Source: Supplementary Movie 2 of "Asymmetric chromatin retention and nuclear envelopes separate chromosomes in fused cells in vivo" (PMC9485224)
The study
The authors use a pulsed 532 nm laser to fuse neuroblasts (neural stem cells) with neighbouring ganglion mother cells (GMCs, smaller differentiating cells) in intact, dissected third-instar larval brains, and follow by live imaging how chromosomes from the two cell types behave in the resulting hybrid cells.

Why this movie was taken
It is the control, a wild type neuroblast that was not fused, for comparison with hybrid cells. His2A::GFP (cyan) marks histone, so chromatin; Cherry::Jupiter (white, labelled mCherry-Jupiter) binds microtubules. Neuroblasts are about twice the size of GMCs. Single panel, spinning disc confocal, 60x objective. The printed clock is h:mm:ss and runs from 0:00:00 to 0:31:00; the frame interval for this movie is not stated. Scale bar 5 µm.

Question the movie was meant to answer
In an unfused neuroblast, how are chromatin and microtubules arranged, and how and when does their arrangement change over the recording?

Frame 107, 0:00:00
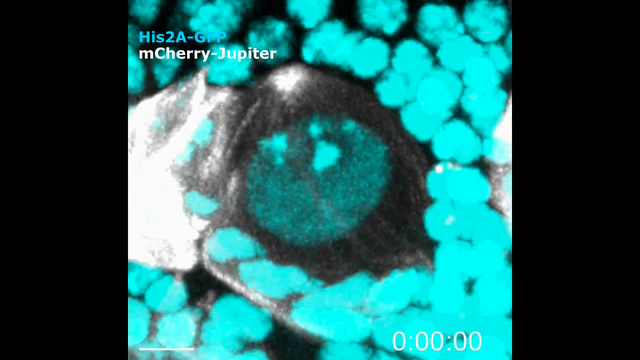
The large central cell is a neuroblast, a stem cell of the larval brain, sitting beside many smaller cells with compact, histone-rich nuclei; those along its lower and right flanks are probably its GMC and neuronal progeny, though some flattened ones could be glia. In other work, neuroblasts divide asymmetrically: one centrosome stays active at the apical cortex through interphase, helps set the spindle axis, and the small GMC buds off at the opposite, basal side (PMC7433902). This cell was not fused, so it provides the normal sequence of chromatin and microtubule changes against which hybrid cells can be judged.

The neuroblast is now in interphase, or at most on the verge of prophase. Its round nucleus, about 13 µm across, has a clear boundary, and His2A is spread thinly through it with no separate condensed chromosomes. A few dense clumps lie in the half facing the single strong Jupiter focus at the cortex. That focus is probably the active apical centrosome. Its microtubules run along the cell's edge, and one faint bundle passes from it across the face of the nucleus toward the basal cortex, so the interphase array spans the cell from apex to base; no spindle has formed. The clumps are probably pericentromeric heterochromatin held toward the centrosome, a Rabl-like arrangement, though no centromere marker confirms it. The progeny nuclei look brighter, probably because their chromatin is packed into a smaller volume.

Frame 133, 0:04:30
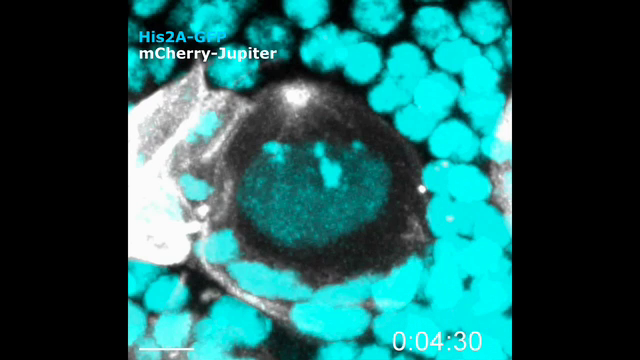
The neuroblast remains in interphase or very early prophase: His2A is still spread through a bounded nucleus, with no separate condensed chromosomes and no spindle. The nucleus is being reshaped, though. By 4:30 its apical face has flattened, shortening it along the centrosome axis from about 12 to 10 µm and widening it slightly, and the gap to the centrosome has grown by about 1 µm. The apical cortex has also drawn inward with the Jupiter focus, perhaps as the cell begins to round up. Microtubules from the aster may be pressing on a pliable nucleus, but most of the flattening appears between 4:00 and 4:30, so a shift in focal plane could account for part of it.

The microtubule bundle that crossed the nucleus at the start is still visible at 1:00 and gone by 2:00, through disassembly or by leaving the imaged plane. The heterochromatin clumps stay along the nuclear face toward the centrosome.

A second, weaker Jupiter focus lies 2–3 µm from the main one toward the nucleus at 2:00, 3:00 and 4:00, and is faint or absent between. Its return to much the same place suggests a persisting body near the edge of the imaged plane rather than one brief cluster. It could be the second centrosome, which in other work sheds most microtubule-nucleating activity in interphase and wanders from the apical cortex (PMC7433902); without a centrosome marker this is only a guess.

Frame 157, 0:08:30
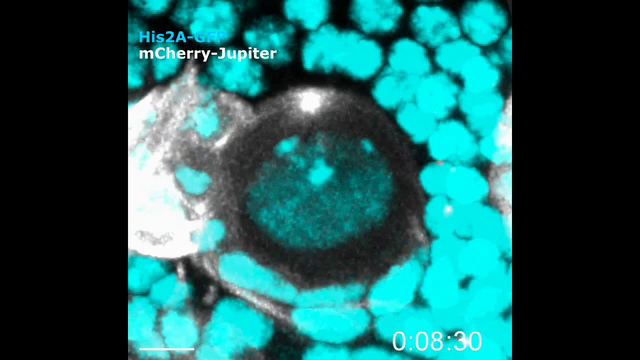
The neuroblast stays in interphase, with no clear sign yet of prophase. The fine texture of its His2A haze at 8:30 is no coarser than it was during the first minutes, so chromosome compaction has not measurably begun. Jupiter inside the nucleus stays at about half its cytoplasmic level, so the nuclear envelope still acts as a barrier. The cell outline has changed from a peaked apex to a smoother, slightly broader dome, which could be early rounding before mitosis.

The Jupiter focus holds its apical position and its size. The faint fan of microtubules from it toward the nucleus comes and goes between time points, so it shows no lasting loss of the interphase array.

The nucleus remains shortened along the centrosome axis, at about 10.5–11.5 µm, while its gap to the centrosome fluctuates between about 2.5 and 4 µm. Microtubules may be jostling a pliable nucleus, though focal shifts could add to this. The heterochromatin clumps remain in the apical half, and the central one has become more compact. A faint Jupiter patch at the apical nuclear face near 6:30 and again at 8:30 could be microtubules or the second centrosome.

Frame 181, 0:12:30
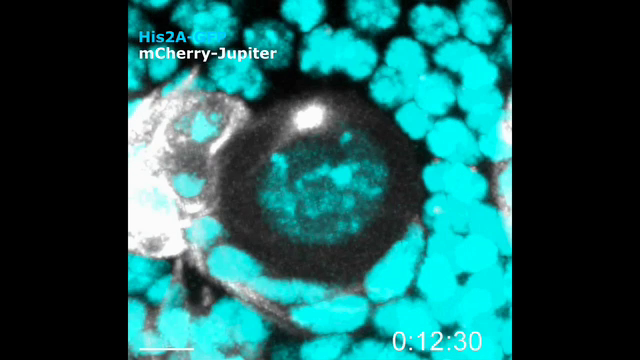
The neuroblast is now clearly in prophase. His2A remains fairly even until about 9:30, turns granular by 10:30, and by 12:30 is gathered into thick threads with emptier gaps between them, so chromosome compaction, probably driven by condensin, is speeding up. The central heterochromatin clump elongates and joins these threads, probably as pericentromeric regions and the arms attached to them become resolvable. The nucleus stays bounded, now rounder and narrower. Jupiter between the threads has risen from about half to two thirds of its cytoplasmic level, so the envelope is still a barrier but may be starting to leak.

The apical centrosome and nucleus have come together: the Jupiter focus, about 3 µm from the nuclear face at 8:30, now lies within about 1 µm of it, partly because the nuclear face has moved apically and partly because the focus has left the cortex by nearly 1 µm. The aster's bright core has enlarged although its overall extent has hardly changed; this could be early centrosome maturation, in which Polo and Aurora A recruit more microtubule-nucleating material in other work, or a focal change. From about 10:30 its microtubules also extend along one shoulder of the nucleus, perhaps through dynein pulling at the envelope. No second centrosome is evident in this plane, so spindle assembly has not visibly begun.

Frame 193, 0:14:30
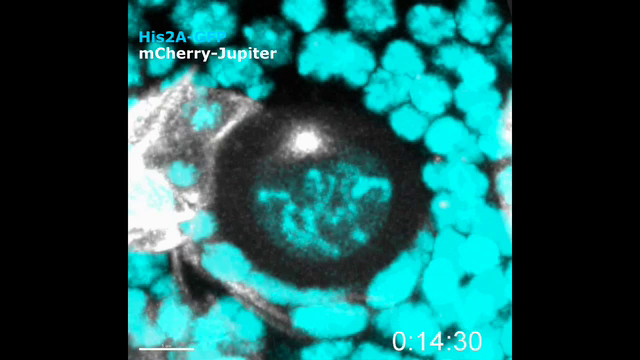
The neuroblast has reached the end of prophase, and its nucleus is now opening to cytoplasmic protein. Jupiter between the chromosomes climbs to the cytoplasmic level by about 14:00 and slightly exceeds it by 14:30, even in the half of the nucleus away from the aster. The envelope has therefore probably become leaky, although some out-of-focus light from the aster could add to this. In other work, neuroblast nuclear pores disassemble at mitotic entry while the surrounding membrane persists (PMC8491657). A faint His2A haze still fills a round nucleus, so histone has not yet dispersed; it may be held on chromatin that is still compacting.

The chromosomes change modestly until 13:30, then by 14:30 sharpen into thick, bent rods separated by emptier nucleoplasm. Condensin probably drives this compaction, shortening and stiffening the chromosomes so that they can later be moved without tangling. The largest heterochromatin mass, central at 12:30, now lies at the nuclear flank, continuous with a hooked arm. Several rods line the nuclear edge, perhaps because they remain tethered to the envelope, although nuclear rotation or a change in optical section could also reposition them.

The apical aster has become more symmetrical and lies against the flattened nuclear face, while its earlier extension along the shoulder has faded. The apical cortex has drawn inward and the cell has widened slightly, consistent with continued mitotic rounding. Centrosome and nucleus have shifted basally together by about 2 µm, so this displacement is not active migration of the centrosome alone. There is still no second pole or spindle in this plane.

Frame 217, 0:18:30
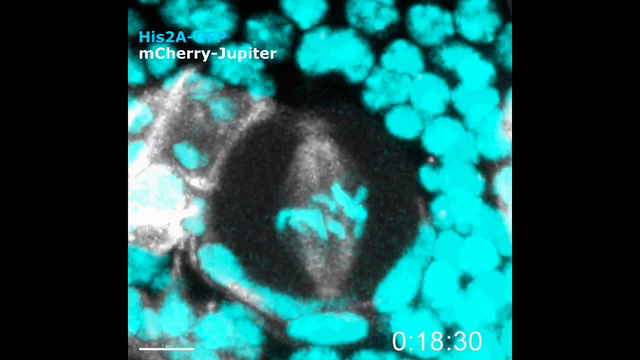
The neuroblast passes from prophase into prometaphase: its nucleus loses its soluble histone and a bipolar spindle captures the chromosomes. The His2A haze drops sharply at 15:00 and is nearly gone by 15:30, while Jupiter among the chromosomes rises from slightly above the cytoplasmic level to more than twice it by 16:30. The opening that had already admitted Jupiter has thus progressed to full exchange and microtubule growth inside the nuclear space, although fly neuroblasts are known to keep envelope membrane and lamina around the spindle (PMC8491657).

Microtubules first fan from the apical centrosome. At 17:00 they fill an oval region with no separate basal pole, and the basal half becomes clear at 17:30–18:30, giving a spindle about 16 µm long. In other work the second centrosome matures only in prophase, once near the basal cortex (PMC7433902), which could explain this order, but that pole may also have entered the imaged plane. The bright apical focus fades as the spindle fills in, perhaps through microtubule redistribution or focal drift.

The condensed chromosomes draw together from about 12 to 9 µm across. At 16:30–17:30 several arms trail basally, probably because their centromeres attach to apical microtubules first. They now lie near mid-spindle, still tilted and uneven, so this is not yet metaphase.

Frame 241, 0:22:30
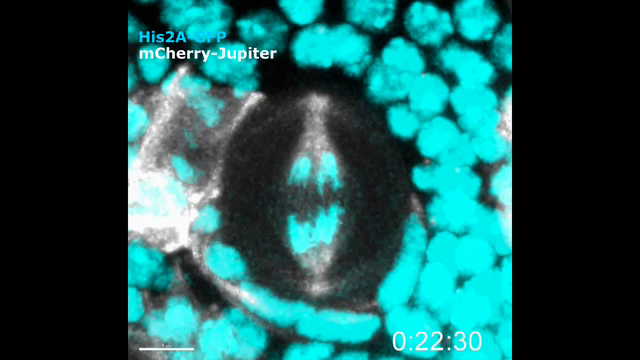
The neuroblast completes chromosome alignment and enters anaphase. Its chromosomes gather into a narrow plate by 21:00–21:30, midway between the spindle poles. The spindle rocks on the way: it is nearly upright at 20:00, tilts by about 10° at 20:30 and is upright again by 21:00, probably because cortical dynein pulls unevenly on astral microtubules until the axis settles. Jupiter resolves into thicker bundles reaching the plate, probably kinetochore fibres under tension.

The plate is intact at 21:30. By 22:00 it has opened into paired rings, as leading chromatin moves apart while the arms still meet at the equator, and by 22:30 two separate sets lie about 5–6 µm apart between centres. Known machinery explains the sudden change: once the checkpoint is satisfied, APC/C activates separase, which cuts cohesin. The arms trail toward the midzone, so kinetochores lead. The spindle lengthens by less than 1 µm, so fibre shortening, anaphase A, does most of the work so far. Jupiter is weak between the sets; no dense central spindle has formed.

The cell lengthens along the spindle and narrows, but shows no furrow or clear size asymmetry yet. The apical focus is distinct again, so its earlier fading was probably partly focal drift.

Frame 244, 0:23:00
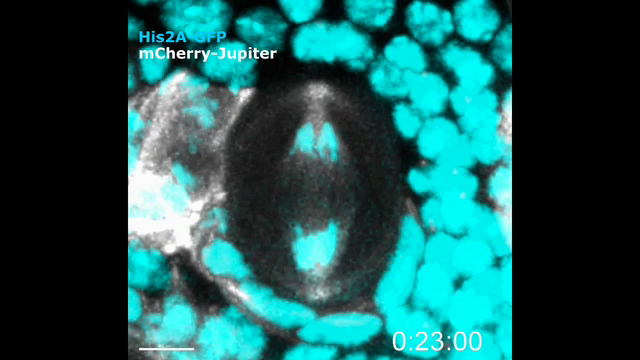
The neuroblast drives its sister chromatids rapidly poleward: the two sets go from about 5.5 to 9.5 µm apart in 30 s. The pole-to-chromosome gap shrinks by roughly 2 µm apically and 1 µm basally as the Jupiter-rich fibres shorten, so anaphase A still dominates. The spindle also lengthens by about 1.4 µm, so anaphase B now contributes, perhaps through motors sliding antiparallel microtubules apart or cortical dynein pulling on asters.

Chromosome arms still trail, but none bridges the midzone in this plane, consistent with complete cohesin removal and resolution of DNA tangles. Only faint, diffuse Jupiter spans the cleared region, so a compact central spindle has yet to form.

The cell elongates and narrows by about 1 µm each, mostly by extending apically, and the apical chromosomes travel farther. In other work, myosin leaves the neuroblast's apical cortex first, letting it expand; that could explain this bias, but myosin is unlabelled. No furrow is visible.

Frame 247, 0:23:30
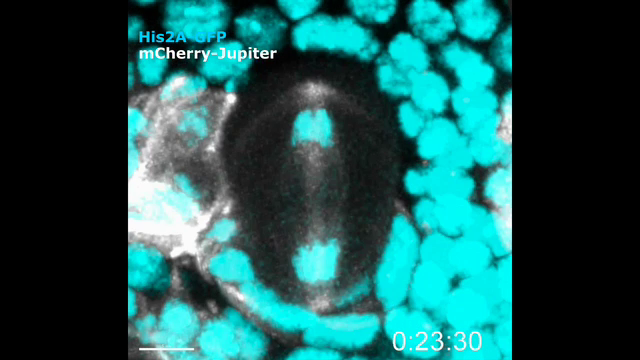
The neuroblast moves into late anaphase, and spindle elongation takes over from fibre shortening. The chromatid sets are now about 12 µm apart, having gained roughly 2.5 µm in 30 s against 4 µm in the previous interval. The poles separate by about 1.4 µm. The apical set still closes on its pole by nearly 1 µm, while the basal set mostly travels with its pole. Both sets become blunter and more compact as trailing arms are drawn in, and the Jupiter-rich fibres behind the apical set fade, probably because kinetochore microtubules have largely depolymerized.

Jupiter now forms a narrow column between the sets, strongest near the apical one: an early central spindle, probably bundled by PRC1/Feo and centralspindlin to help position the furrow.

The cell's apical half swells outward while its basal flanks draw in, with neighbouring nuclei following. This first clear size bias strengthens the idea of early apical relaxation and basally retained myosin, though no sharp furrow has formed.

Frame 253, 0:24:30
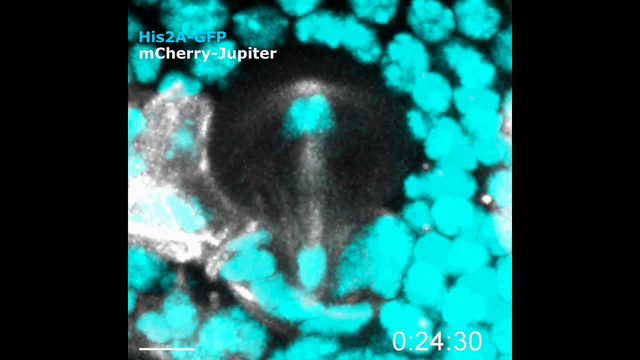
The neuroblast begins asymmetric cytokinesis as anaphase movement winds down. Its chromatid sets gain only about 1.5 µm in 60 s, reaching nearly 14 µm apart, while pole separation barely changes; most of this gain comes from the apical set closing on its pole.

The apical half swells to roughly 19 µm wide, pushing aside the neighbouring Jupiter-rich cell, while the basal flanks pinch inward and progeny nuclei move into the space. The basally displaced constriction sets aside a much smaller domain, the prospective GMC. Basal actomyosin contraction with apical relaxation could produce this shape, though neither myosin nor membrane is labelled.

The central spindle tightens into a column about 2 µm wide, while faint microtubules fan toward the constricting flanks, where both populations could guide the furrow. Jupiter still crosses the constriction without a compact midbody, so division is incomplete. The basal chromatin narrows and lengthens, perhaps squeezed by the furrow; the apical set broadens with softer edges, possibly early decondensation or a focal change.

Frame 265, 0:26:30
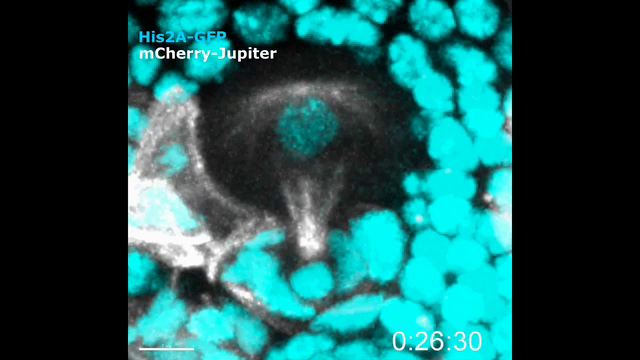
The neuroblast completes most of furrow ingression while both daughter nuclei re-form, at about 14 µm apart. From 25:00 the spindle's Jupiter signal clears beside the apical nucleus and converges on the basal constriction, becoming a bright bundle about 2.4 µm wide by 26:30, with microtubules splaying back into the neuroblast. The actomyosin ring is probably squeezing the central spindle into a midbody precursor; abscission is not shown.

The apical His2A mass turns pale, granular and round by 25:30, reaching about 5.5 µm, which favours true decondensation over the focal change I allowed earlier. The basal mass rounds to about 4 µm but stays dense, so the future GMC's chromatin opens less or later. Smooth outlines suggest nuclear envelopes are resealing, and in other work the neuroblast's nucleus draws on a larger membrane supply.

Apical Jupiter spreads from a focus into an arc about 11 µm wide over the nucleus, probably as the centrosome's microtubules lengthen into an interphase array.

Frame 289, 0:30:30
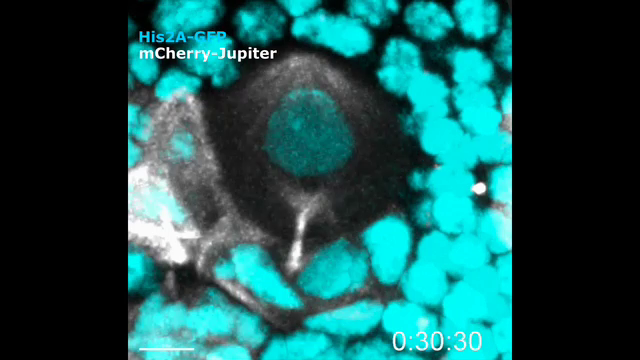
The neuroblast and its new GMC return to interphase while still joined by a midbody. From 26:30 to 28:30 the bridge microtubules compact into a dense rod, and by 29:30 the rod has a central waist, probably where antiparallel microtubule ends overlap under the closed contractile ring. By 30:30 the bundle is thinner, dimmer and tilted, but Jupiter still spans the bridge, so abscission is not shown.

The neuroblast nucleus expands from about 5.6 to 8 µm, roughly a threefold volume gain if spherical. Its His2A pales and becomes finer until about 28:00 as chromatin decondenses into the growing volume, then brightens slightly while the nucleus is still enlarging, which suggests that histone is being imported. Jupiter inside it falls relative to the cytoplasm over the last two minutes, so the nuclear barrier is probably working again. Denser chromatin stays on the apical side, fitting a Rabl-like arrangement inherited from centromere-led anaphase.

The GMC chromatin pales and spreads from about 27:00, so it decondenses later; an overlapping neighbouring nucleus makes its size uncertain. In other work GMC nuclei hardly grow after sealing because most of the membrane reservoir stays with the neuroblast (PMC8491657).

The apical Jupiter arc softens into a diffuse cap as the cortex becomes peaked again, suggesting that mitotic rounding is reversing. A discrete interphase aster has not yet re-formed in this plane.

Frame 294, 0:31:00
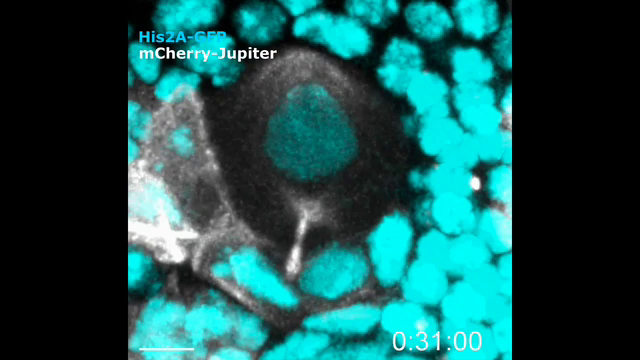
The neuroblast continues rebuilding its interphase nucleus, which enlarges from about 8 µm across to roughly 8.5 by 9 µm, probably by importing protein and adding envelope membrane; a slight focal change could account for part of this. Its His2A is slightly brighter although the nucleus is larger, and Jupiter within it has dropped to about a third of the cytoplasmic level, both fitting an envelope that again imports histone and keeps cytoplasmic protein out. His2A is now nearly even, with a denser apical rim and a tapered face toward the Jupiter cap, perhaps shaped by microtubules there. The nucleus is still well short of the 13 µm seen at the start, so growth is unfinished.

The midbody stays intact: Jupiter still spans the bridge with a narrow waist, while the splayed microtubules at its neuroblast end draw closer to the rod. The daughters therefore remain joined, without visible abscission. GMC chromatin looks slightly more even, consistent with its later decondensation.

The apical cortex keeps the narrower, peaked outline it had at 30:30. In this control, about 7–8 minutes separate the rise of nuclear Jupiter to the cytoplasmic level from anaphase onset, and about 6–7 minutes separate loss of the histone haze from it; in other work nuclear pores disassemble about 5.5 minutes before anaphase (PMC8491657). The chromatin segregates into two distinct nuclei.

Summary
This neuroblast renews itself while producing a small GMC: an apical centrosome probably marks its polarity axis, a bipolar spindle separates the chromosomes, and a basally displaced furrow divides the cell unequally. At 0:00 its 13 µm nucleus held diffuse chromatin with apical heterochromatin clumps, facing one Jupiter-rich aster whose microtubules ran along the cell's edge and across the nucleus. Chromosome compaction was not measurable at 8:30, began around 9:30–10:30 and was clear by 12:30. Nuclear Jupiter reached the cytoplasmic level at 14:00–14:30, and the histone haze was lost at 15:00–15:30. The spindle became visibly bipolar by 17:30–18:30, rocked by about 10° at 20:30, and aligned the chromosomes by 21:00–21:30. Sister chromatids began to part between 21:30 and 22:00 and formed two sets by 22:30, first mainly by fibre shortening, then with more spindle elongation. The apical half swelled as the basal flanks pinched from 23:30, probably through uneven actomyosin tension, and the central spindle was gathered into a midbody by 26:30–28:30. Both nuclei re-formed; the neuroblast's decondensed by 25:30, the GMC's only from about 27:00, in keeping with the unequal nuclear growth and decompaction reported in these cells (PMC8491657). At 31:00 the neuroblast nucleus was about 8.5–9 µm across, and microtubules still spanned the bridge, so abscission was not seen.

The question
The movie answers this clearly for the main sequence in one cell. In interphase, chromatin is diffuse inside a bounded nucleus and microtubules focus apically (0:00:00–0:08:30). In prophase, chromatin forms threads beside the apical aster (0:12:30). Jupiter enters the nucleus (0:14:00–0:15:00), then microtubules build a bipolar spindle there and align the chromosomes (0:16:00–0:21:30). Two sets separate without a visible bridge (0:22:30–0:23:30), a central spindle forms (0:23:30–0:24:30), and two nuclei re-form with a midbody between the daughters (0:26:30–0:31:00). It answers only partly for the origin of the second pole, the exact course of envelope opening and final GMC nuclear size, because focus, markers and overlapping nuclei limit them.

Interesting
Jupiter equals and then exceeds its cytoplasmic level in the nucleus by 14:30, before the histone haze falls at 15:00. The nucleus may open in steps, or the haze may be histone still bound to chromatin. My confidence in the order is moderate, since the aster adds out-of-focus light; inert tracers of graded size and a nuclear-pore marker in 3D would test it.

Heterochromatin faces the centrosome at 0:00, and an apical chromatin rim returns by 30:30–31:00. Chromosome orientation may be inherited through mitosis. My confidence is moderate; centromere and centrosome markers, plus microtubule depolymerization after division, would separate inheritance from active tethering.

Nuclei at the basal flank, of progeny or perhaps glia, are thin crescents when the neuroblast is rounded (22:30), and some become thicker and move inward as it furrows (24:30). Division may mechanically load its neighbours. The shape change is fairly clear, although different nuclei may enter the plane; membrane- and cell-type-labelled 3D imaging, blocking rounding or furrowing, and tension reporters would test it.

